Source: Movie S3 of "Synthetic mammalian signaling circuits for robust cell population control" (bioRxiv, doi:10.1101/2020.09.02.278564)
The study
The authors engineer CHO-K1 hamster cells to make and sense the plant hormone auxin, as a signal of their own density. Auxin triggers degradation of AID-tagged proteins: a blasticidin-resistance enzyme (fused to mCherry) and iCasp9, a death-inducing caspase switched on by AP1903 (fused to a GFP).

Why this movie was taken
It is the repeat of a long-term culture experiment with clonal line PC1, at different seeding densities and with a larger imaging area. Three greyscale panels, left to right: uncontrolled growth (auxin precursor NAM only), negative feedback (NAM plus blasticidin), paradoxical feedback (NAM, blasticidin and AP1903). Doses in the first experiment, described as similar: 100 µM NAM, 50 µg/ml blasticidin, 50 nM AP1903. Which channel is shown is not stated. Medium was partly replaced every 12 h, with old medium centrifuged to remove floating cells. Interruptions: room temperature for 12 h at day 9; CO2 cut for 12 h at day 33. Printed clock 2.3 to 45.9 days. Scale bar 1000 µm (printed "uM").

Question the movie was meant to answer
How does cell density change over weeks in each of the three conditions?

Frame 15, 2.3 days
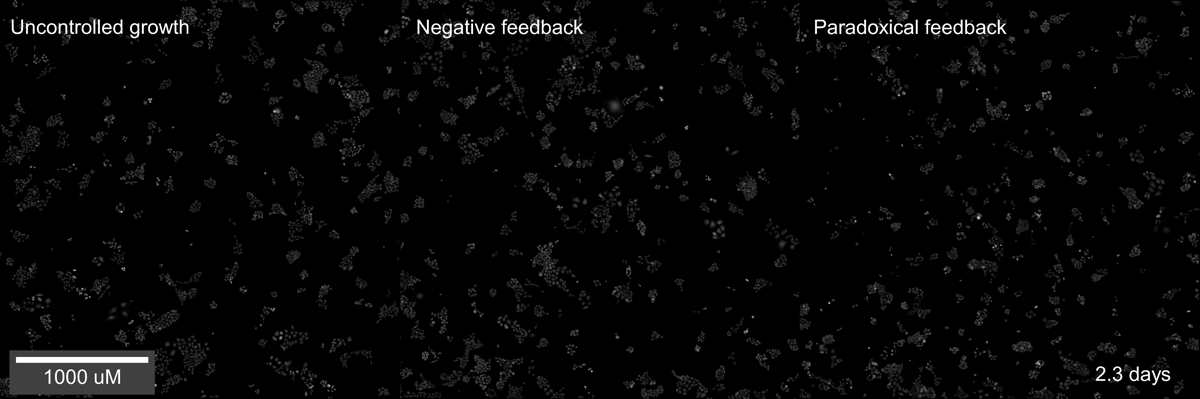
Each PC1 cell both makes and senses a population signal. In this design an enzyme converts NAM into auxin, which spreads through the shared medium, so its concentration should rise with cell number. Inside cells, auxin bridges a TIR1-type receptor to the AID tag, sending tagged proteins to the proteasome. With blasticidin present, crowding should therefore strip cells of their resistance enzyme and slow or kill them. Adding AP1903 makes auxin protective as well: sparse cells keep iCasp9 and risk death, while auxin removes it. A mutant blind to auxin would keep its resistance and escape negative feedback, but in the paradoxical condition it would also keep iCasp9, so the experiment probes whether control lasts for weeks.

All three populations are still sparse, living as scattered islands with wide bare ground between them, most of several to several tens of cells and probably descended from one or a few founders. Each oval spot is probably one cell; the channel is not stated, so brightness cannot be read as enzyme or iCasp9 level. Uncontrolled cells have doubled about every 0.8 days and cells in blasticidin nearly as fast. The paradoxical population kept pace for the first day but then fell behind, doubling only about every 1.5 days. Because AP1903 is the only extra drug, iCasp9 killing at low auxin is the likeliest brake, though it is incomplete and no individual death is resolved.

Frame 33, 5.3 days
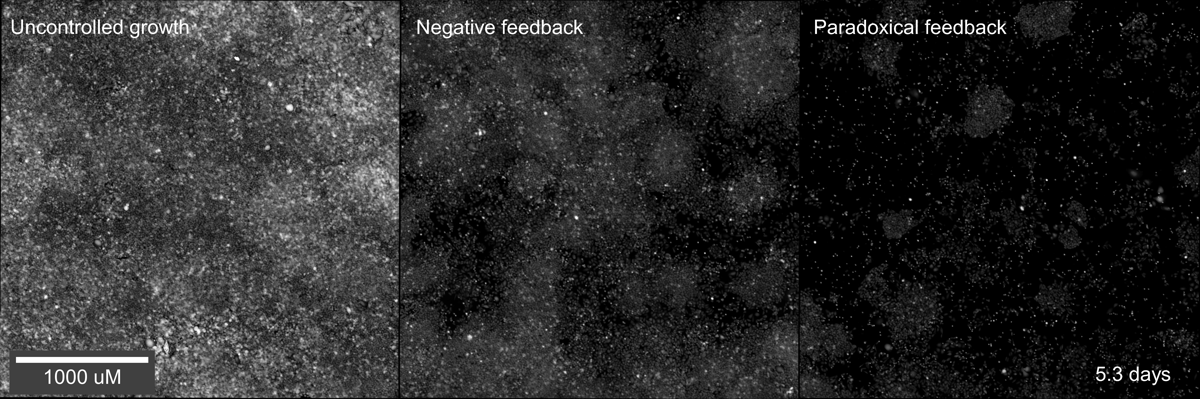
The three populations now separate clearly. Without blasticidin, PC1 islands keep dividing about every 0.7 days, spread and fuse, closing nearly all bare ground by about 4.8 days. The sheet then becomes brighter and grainier, probably as cells crowd and pile up; auxin alone does not stop them.

Under negative feedback, islands grow almost as fast and merge, but their cover stalls at about four-fifths of the field from 4.6 days and the last gaps never close. From about 5.2 days the thinner regions loosen into small separate cells. This fits a delayed brake just beginning to act: auxin must accumulate, the resistance enzyme must be degraded, and blasticidin must then block protein synthesis long enough to kill.

The paradoxical population keeps doubling only about every 1.4 days while still sparse, which AP1903-triggered iCasp9 killing would explain. Its cover peaks near 28% at 4.3–4.8 days and falls to 21% by 5.3 as many islands fray. At 5.3 days small bright cells appear all at once over ground that had been bare, too fast for division, so they are probably dying or dead cells shed from islands and scattered by a medium change. This loss probably mixes blasticidin toxicity with iCasp9 killing, which the frames cannot separate. Neither drug-treated population has yet shown a steady density.

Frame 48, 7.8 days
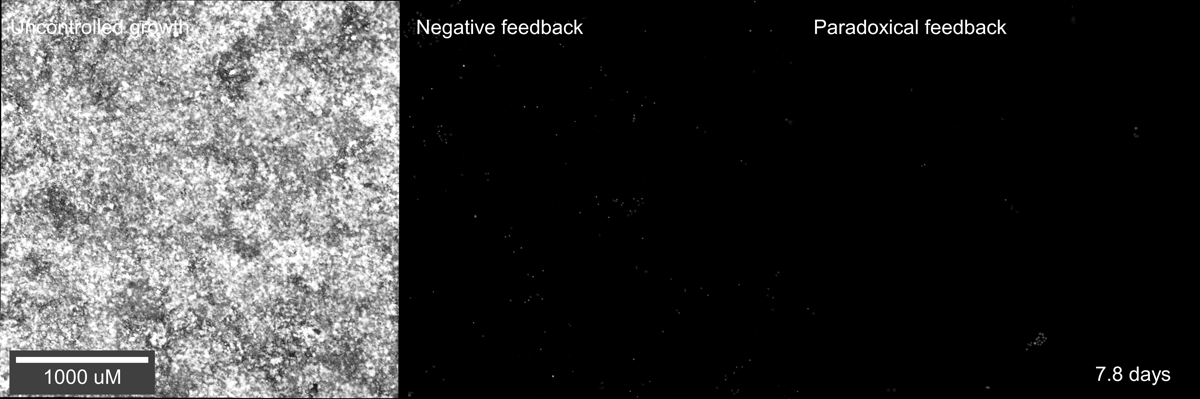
Both blasticidin-treated populations now crash well past any set point, so the brake overshoots on the way down too. Paradoxical islands thin until about 6.2 days, when more than half of the remaining cells vanish within about four hours, probably because dead cells lift off together. Loose groups linger at 6.7 days, and by about 7.2 only one small cluster and a few dozen spots are left. The negative-feedback layer holds until 5.3 days, then falls from about four-fifths cover to half by 6.2 and one-twentieth by 7.0, leaving mostly scattered spots and one loose corner group by 7.8.

Killing probably outlasts crowding because partial medium changes dilute auxin gradually, and because blasticidin blocks the protein synthesis needed to rebuild the resistance enzyme. As auxin falls in the paradoxical culture, returning iCasp9 could add to the loss, but this is not resolved here.

The NAM-only culture remains confluent and brightens strongly, probably through piling up, reporter build-up or both. It should hold the most auxin, so auxin-driven reporter loss alone cannot explain the darkening elsewhere; some living cells could still be dim from blocked synthesis. Whether the remaining signal-positive cells are viable, and can regrow, is still open.

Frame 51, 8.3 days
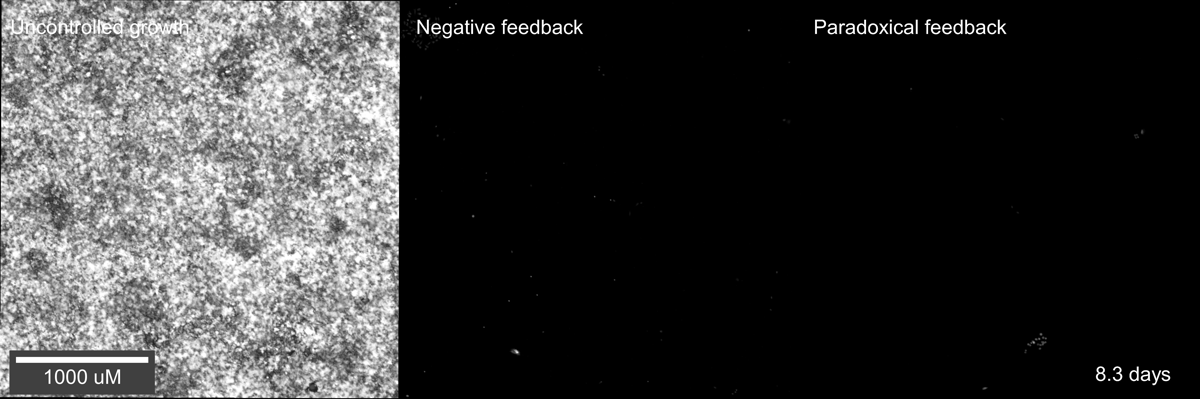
The negative-feedback population is still declining, though more slowly because few cells are left. Its scattered spots fade or disappear one by one between 7.8 and 8.3 days, including most of the loose groups, and fewer than half remain. With so few auxin-producing cells and repeated medium dilution, auxin should now be falling, so continued loss probably reflects earlier blasticidin damage. The exception is the loose group of cells in one corner, which was already there as the layer around it died and keeps its place and number. These cells are therefore survivors spared in place, not resettled cells or a newly built colony; lower local auxin exposure or higher resistance could have saved them. The single bright object at 8.3 days appears too suddenly to count as growth.

The paradoxical cluster holds its place and roughly its size, so it has outlasted the crash but is not visibly expanding. Low auxin should spare its resistance enzyme while also letting iCasp9 return; whether division or death wins is unresolved.

The NAM-only sheet stays confluent, with brightness fluctuations but no clear trend.

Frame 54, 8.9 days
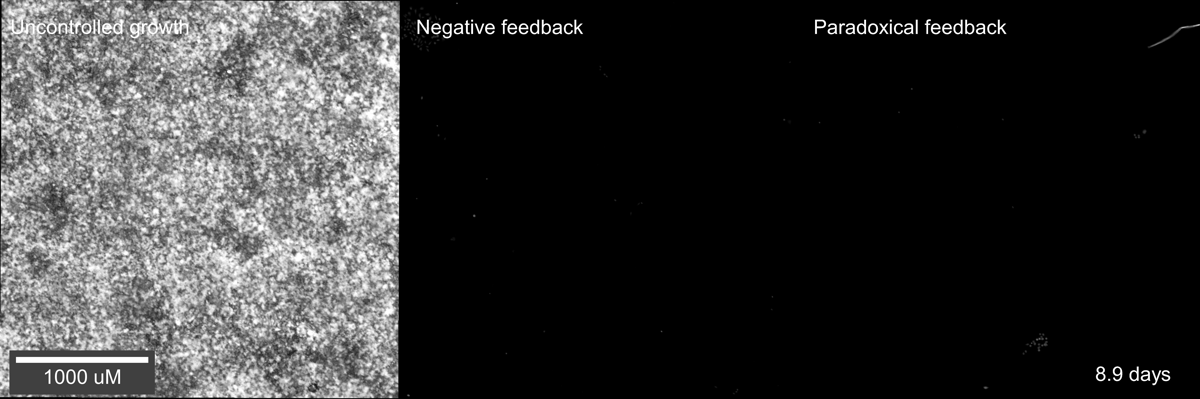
The crash has largely run its course, and both blasticidin-treated populations are now tiny remnants that neither rebound clearly nor fully disappear. Under negative feedback, the loose corner group persists while some scattered spots are lost. The bright object near the lower edge stays in place until 8.7 days but is gone by 8.9, so it was probably a loosely attached dead or dying cell or clump.

In the paradoxical culture, the small cluster and a few isolated cells keep their positions without clear expansion. CHO cells usually double in about a day, so half a day without obvious growth could reflect lingering blasticidin damage, division balanced by iCasp9 killing, or simply too little time. The room-temperature interruption may also slow cells around now.

The NAM-only sheet stays confluent. All three cultures brighten at 8.5–8.7 days and dim together by 8.9, so this is not circuit-specific regulation. The corner group's brighter look at 8.5 days is part of the same shared change, so only its survival, not recovering signal, can be claimed.

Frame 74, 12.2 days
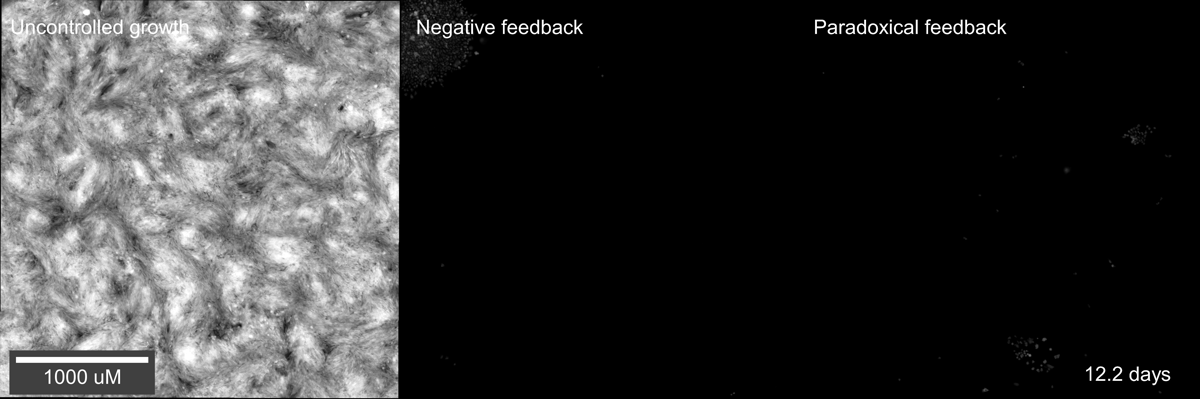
Survivors in both blasticidin-treated populations are now regrowing, so the crash left viable cells. Under negative feedback, the corner group starts to thicken and spread by about 9.1 days and reaches roughly 650 µm into the field by 12.2, about one doubling of visible cells per day. With few auxin producers, resistance enzyme has probably reaccumulated, releasing these cells from blasticidin; inherited resistance is also possible, and one colony cannot distinguish them. The rest of that field stays nearly empty, so regrowth is local.

In the paradoxical culture, a second small group builds up from about four cells to nearly thirty, also close to daily doubling, while the original cluster spreads and gains cells more slowly. Returning iCasp9 at low auxin therefore does not visibly hold back every surviving cell, although death balancing division could explain the slower cluster. About a dozen isolated cells appear together on one side at 11.9 days, too suddenly for division, so they have probably resettled.

The NAM-only sheet stays confluent but, from about 10 days, reorganises from a grainy layer into swirling bundles around bright mounds. Its cells are probably elongating, aligning and piling up; whether recovery from the room-temperature interruption contributes is unclear.

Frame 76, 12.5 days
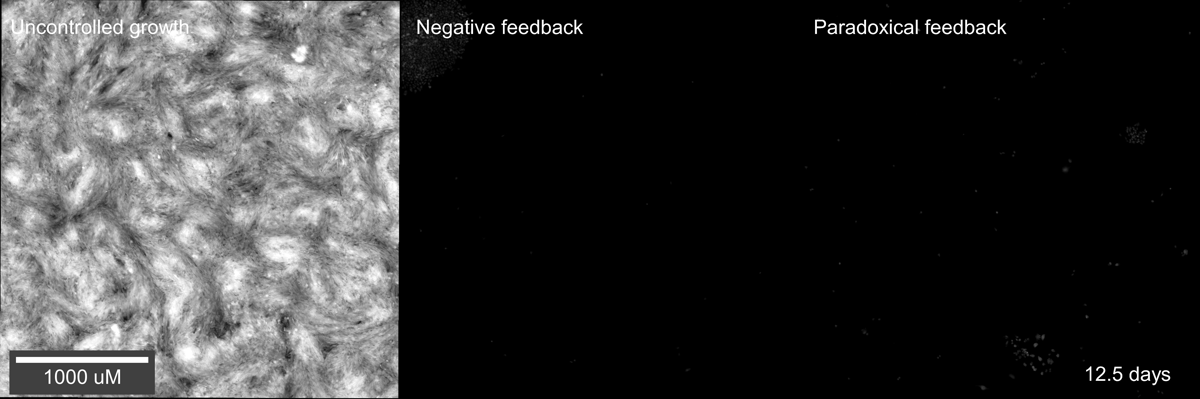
Loose cells have probably settled across both blasticidin-treated cultures, giving regrowth new possible starting points. About thirty isolated spots appear together at 12.4 days, across the negative-feedback field and the side of the paradoxical field that were almost empty at 12.2. This is too fast and too widespread for division, and it comes half a day after the first scattered paradoxical cells appeared, the interval between medium changes. A medium change could have dislodged cells from colonies, including some outside the field, or returned cells the centrifugation missed. Many spots hold their positions at 12.5 days, which suggests attachment, though they are dimmer and their viability is unknown.

The negative-feedback colony barely advances. It looks dimmer and more finely grained and loses bright cells at its edge, probably because loosely attached cells were shed. It dims at 12.4 days while other cells brighten, so shared brightness flicker does not explain this; reporter loss or focus could.

The upper paradoxical cluster becomes more compact as outlying cells disappear, while the lower one persists with unusually large spots among small ones, possibly enlarged, stressed cells. Neither clearly grows. The NAM-only sheet keeps its swirls.

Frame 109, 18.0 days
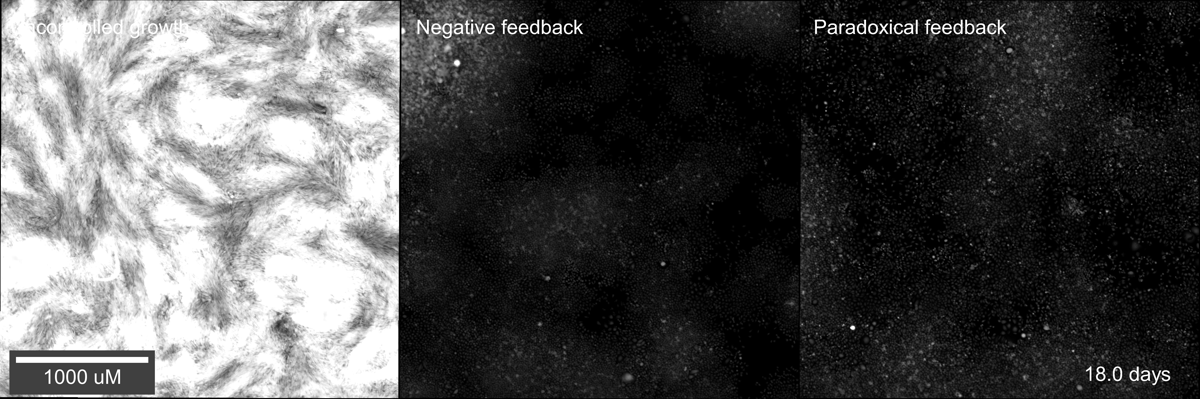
Both blasticidin-treated populations enter a second growth phase, which shows that many of the recently settled cells were viable. Isolated cells keep appearing until about 13.5 days, faster than division could supply them; small islands become clear by about 14.5–15 days, then enlarge and largely merge into dim, grainy cover by 17–18 days. Growth from so many sites fits low auxin letting the resistance enzyme return, although selection for resistance remains possible.

The paradoxical culture fills in sooner and more densely, with about twice as many cells as negative feedback at 17.0 days. Both rise at about one doubling per day from 13 to 17 days, so more settled founders could explain the lead. iCasp9 does not visibly slow this phase, unlike the first days of culture, although newly settling cells could mask some killing.

The negative-feedback corner colony expands from roughly 0.7 mm into the field to just over 1 mm by 17.0 days, but its sharp margin breaks up by 18.0. Neighbouring islands may be joining it, or edge cells may be detaching. A renewed brake is not yet evident.

The NAM-only sheet keeps its main swirls while its mounds broaden and brighten to display saturation, probably through continued piling up, reporter accumulation or both.

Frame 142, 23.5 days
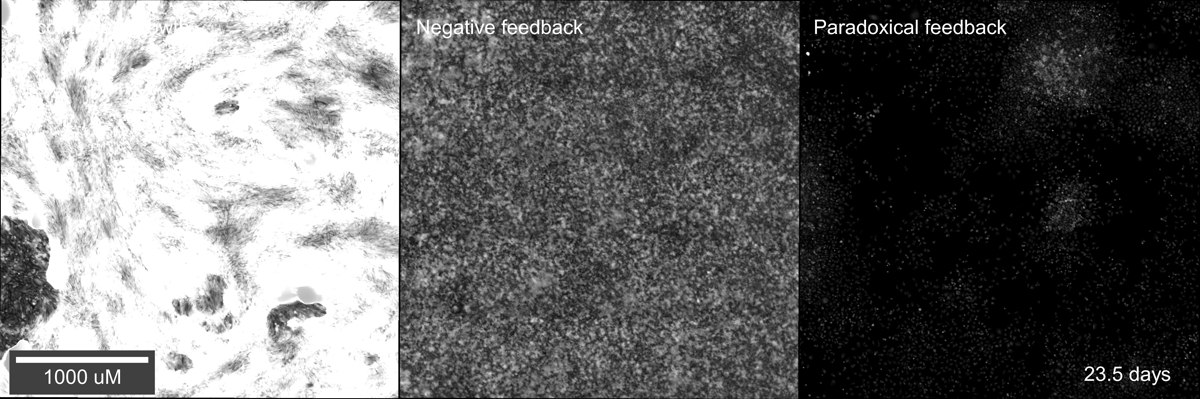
The two blasticidin-treated populations now part ways. Under negative feedback, cells fill the remaining ground between about 18 and 20 days, and the layer then brightens and stays continuous to 23.5 days. The first layer began thinning within about a day of reaching its peak, so the brake now looks weak or late. Auxin-insensitive cells that keep their resistance enzyme could explain this, but density alone cannot show mutation.

The paradoxical population loses its early lead and thins from about 20 days, reaching a trough at about 22.2 with roughly 40% fewer visible cells. Renewed auxin-driven enzyme loss probably restores blasticidin toxicity, a gentler second brake than the first crash. iCasp9 could also remove auxin-blind cells, though no such killing is resolved. By 23.5 days the population is already recovering: two dense groups brighten and broaden from about 22.5 days, among scattered cells.

The NAM-only tissue tears locally by about 20.5 days and loses a large patch at its edge, abruptly, by 22.0. Packed, elongated cells remain in the gap, which supports multilayering; the upper layers probably peeled under contractile tension. Some of these cells look rounder by 23.5 days.

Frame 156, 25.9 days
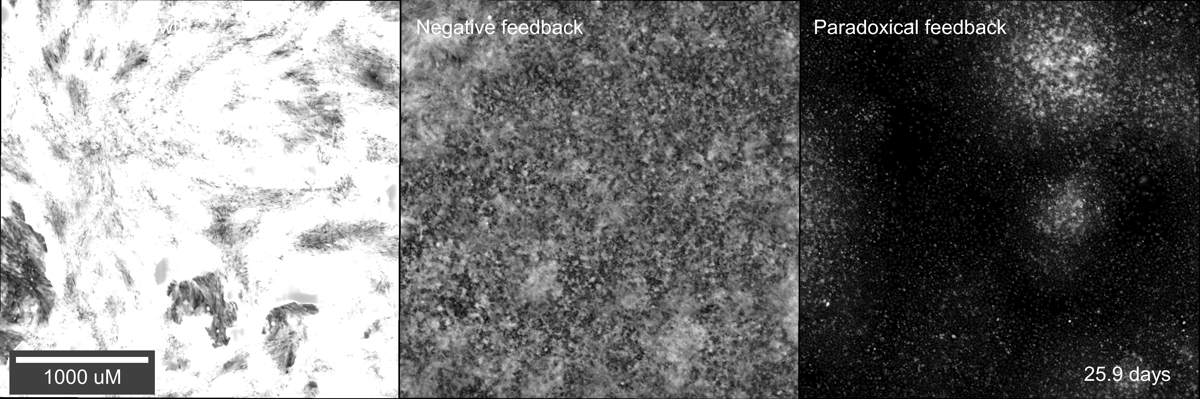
The paradoxical population keeps regrowing from a much higher trough than after the first crash. Its two dense groups continue to widen and brighten, and cells fill much of the ground between them by 25.9, though bare patches remain. Visible cover rises from about a fifth to nearly three-fifths of the field and more cells can be counted, so this is growth and not brightening alone. Lower density and medium dilution probably reduced auxin, letting resistance enzyme return; iCasp9 should return too, but evidently does not stop net growth. The groups brighten more than they spread, suggesting piling up, reporter recovery or both.

The negative-feedback layer stays continuous and grows patchier, with brighter mounds and a fibrous corner, somewhat like the early NAM-only sheet. About six days after closure it still shows no thinning, strengthening the case for escape from blasticidin, by mutation or otherwise.

In the NAM-only tissue, cells progressively refill the large edge gap and close a small tear, while a lower tear widens, so repair and peeling coexist.

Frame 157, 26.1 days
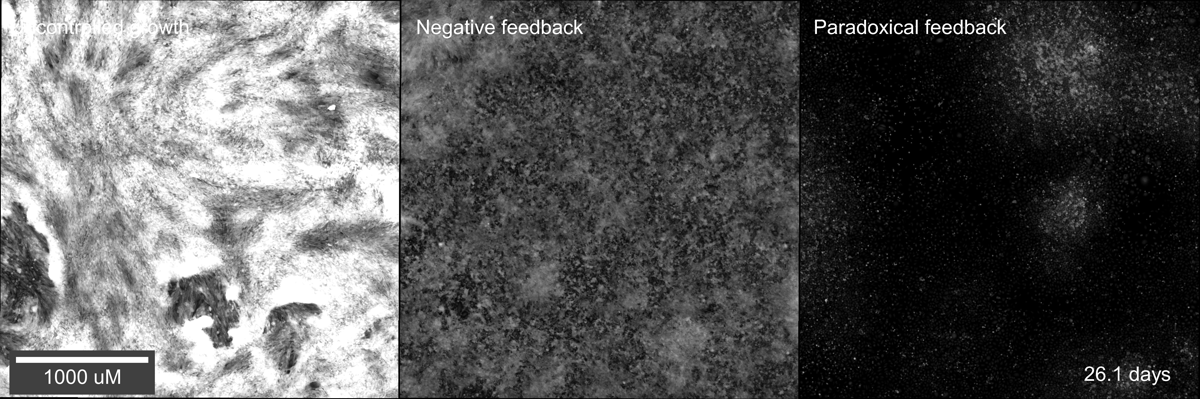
None of the three populations clearly changes in density over these roughly five hours. All of them dim together while their mounds, groups and gaps stay in place. Auxin control should not act alike in cultures with such different densities and drugs, so this is most likely shared brightness flicker rather than reporter loss or death. Part of the paradoxical groups' earlier brightening may therefore not have been piling up or reporter recovery; their wider cell cover remains better evidence of regrowth.

With less saturation, the NAM-only tissue shows its organisation: elongated cells run in aligned streams that bend around one another and around dense mounds. The tears keep nearly the same outlines, and very bright bands border parts of them. Cells there are probably heaped up where the upper layer pulled back, which fits peeling under contractile tension. Aligned cells still cover the exposed floor.

The negative-feedback layer remains continuous, so its apparent escape from the brake persists.

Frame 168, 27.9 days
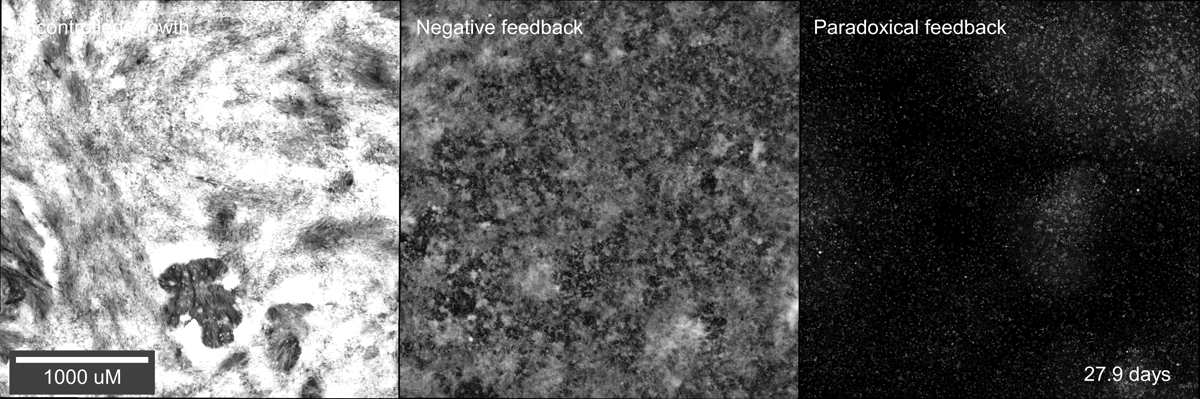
The paradoxical population's regrowth loses momentum, and its cells become more evenly spread. Its upper group fades gradually, most clearly by 27.6 days, while the central one dims but lengthens. Finely scattered cells persist across the ground between them. Because the negative-feedback layer brightens meanwhile, shared flicker cannot explain this. A renewed brake in the crowded groups, by enzyme loss or blasticidin killing, is plausible, but outward movement or changed focus could also contribute. There is no collapse like the first one.

The negative-feedback layer keeps nearly full cover but becomes coarser, with brighter mounds, a few compact clumps and small dark pits. Cells are probably piling up and pulling together, with local detachment. Widespread killing is not evident, so the apparent escape holds.

In the NAM-only tissue, aligned cells thicken over much of the edge gap, and the smaller lower tear partly fills. The central tear instead keeps opening, from about 0.18 to 0.27 mm², and its margin becomes scalloped. Repair and peeling therefore go on side by side, and tension in the upper layer probably still wins at the central tear.

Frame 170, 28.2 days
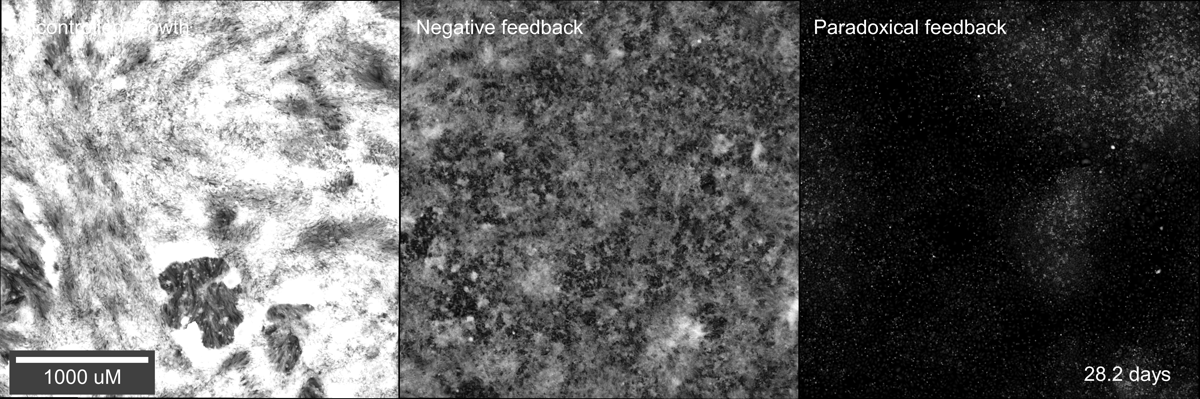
None of the three populations gains or loses cells clearly over these seven hours, which is less than a typical CHO division cycle. In the paradoxical culture, the upper group stops fading: cells along its outer side look slightly brighter and more distinct at 28.1–28.2 days, while the central group keeps its place and extent. This weakens my suggestion that a renewed brake was thinning the upper group, since focus or brightness could explain part of the fade. Growth and loss may be close to balance, but seven hours cannot establish a set point. A few very bright, isolated spots appear or shift between time points, so they are probably loose, dying or dead cells rather than new colonies.

The negative-feedback layer keeps its cover, mounds and small pits, so its apparent escape from the brake persists. The NAM-only tissue brightens at 28.1 days and returns by 28.2 without rearranging its streams, which is not growth. Its tears keep nearly the same margins, so repair and peeling are both slow here.

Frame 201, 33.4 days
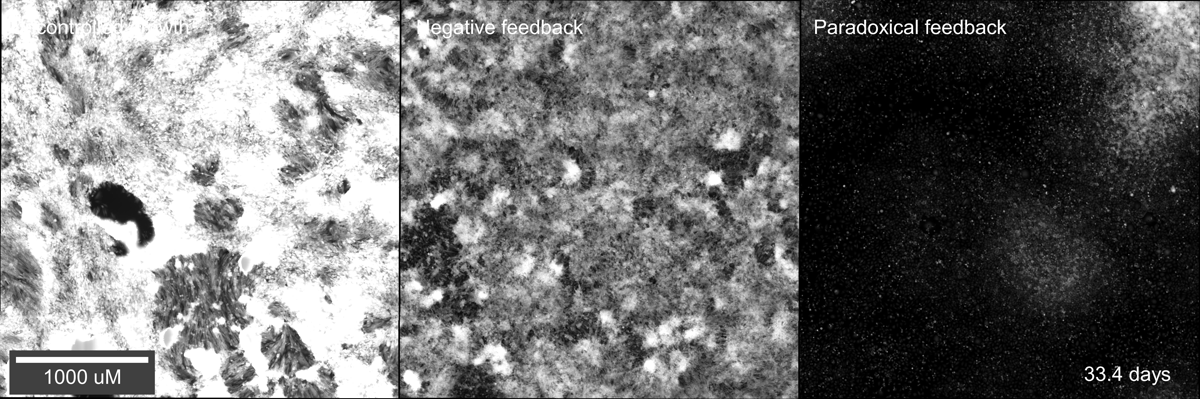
The NAM-only tissue keeps pulling itself apart. From 28.2 to 32.6 days its central tear widens steadily, and a tongue of upper tissue beside it shortens into a rounded knob, which fits contractile retraction. Aligned cells still cover the exposed floor, and small windows open elsewhere. Between 32.6 and 33.4 days a different hole appears abruptly: it is almost black with no visible cells, so the full thickness probably detached. The CO2 interruption around day 33 may have stressed the cells, but medium-change shear could also have freed them.

The negative-feedback layer also coarsens, with more bright, compact mounds and a few widening dark pits. Cells are probably drawing together and detaching locally; cover remains nearly complete, so the apparent escape holds.

The paradoxical population redistributes without collapsing. Its upper group thins on one flank but becomes denser toward the corner, especially from 31.7 days, while the central group rounds and broadens. This local regrowth argues against a sustained brake there. Elsewhere cells stay dim and scattered, so low overall density persists but is not uniform.

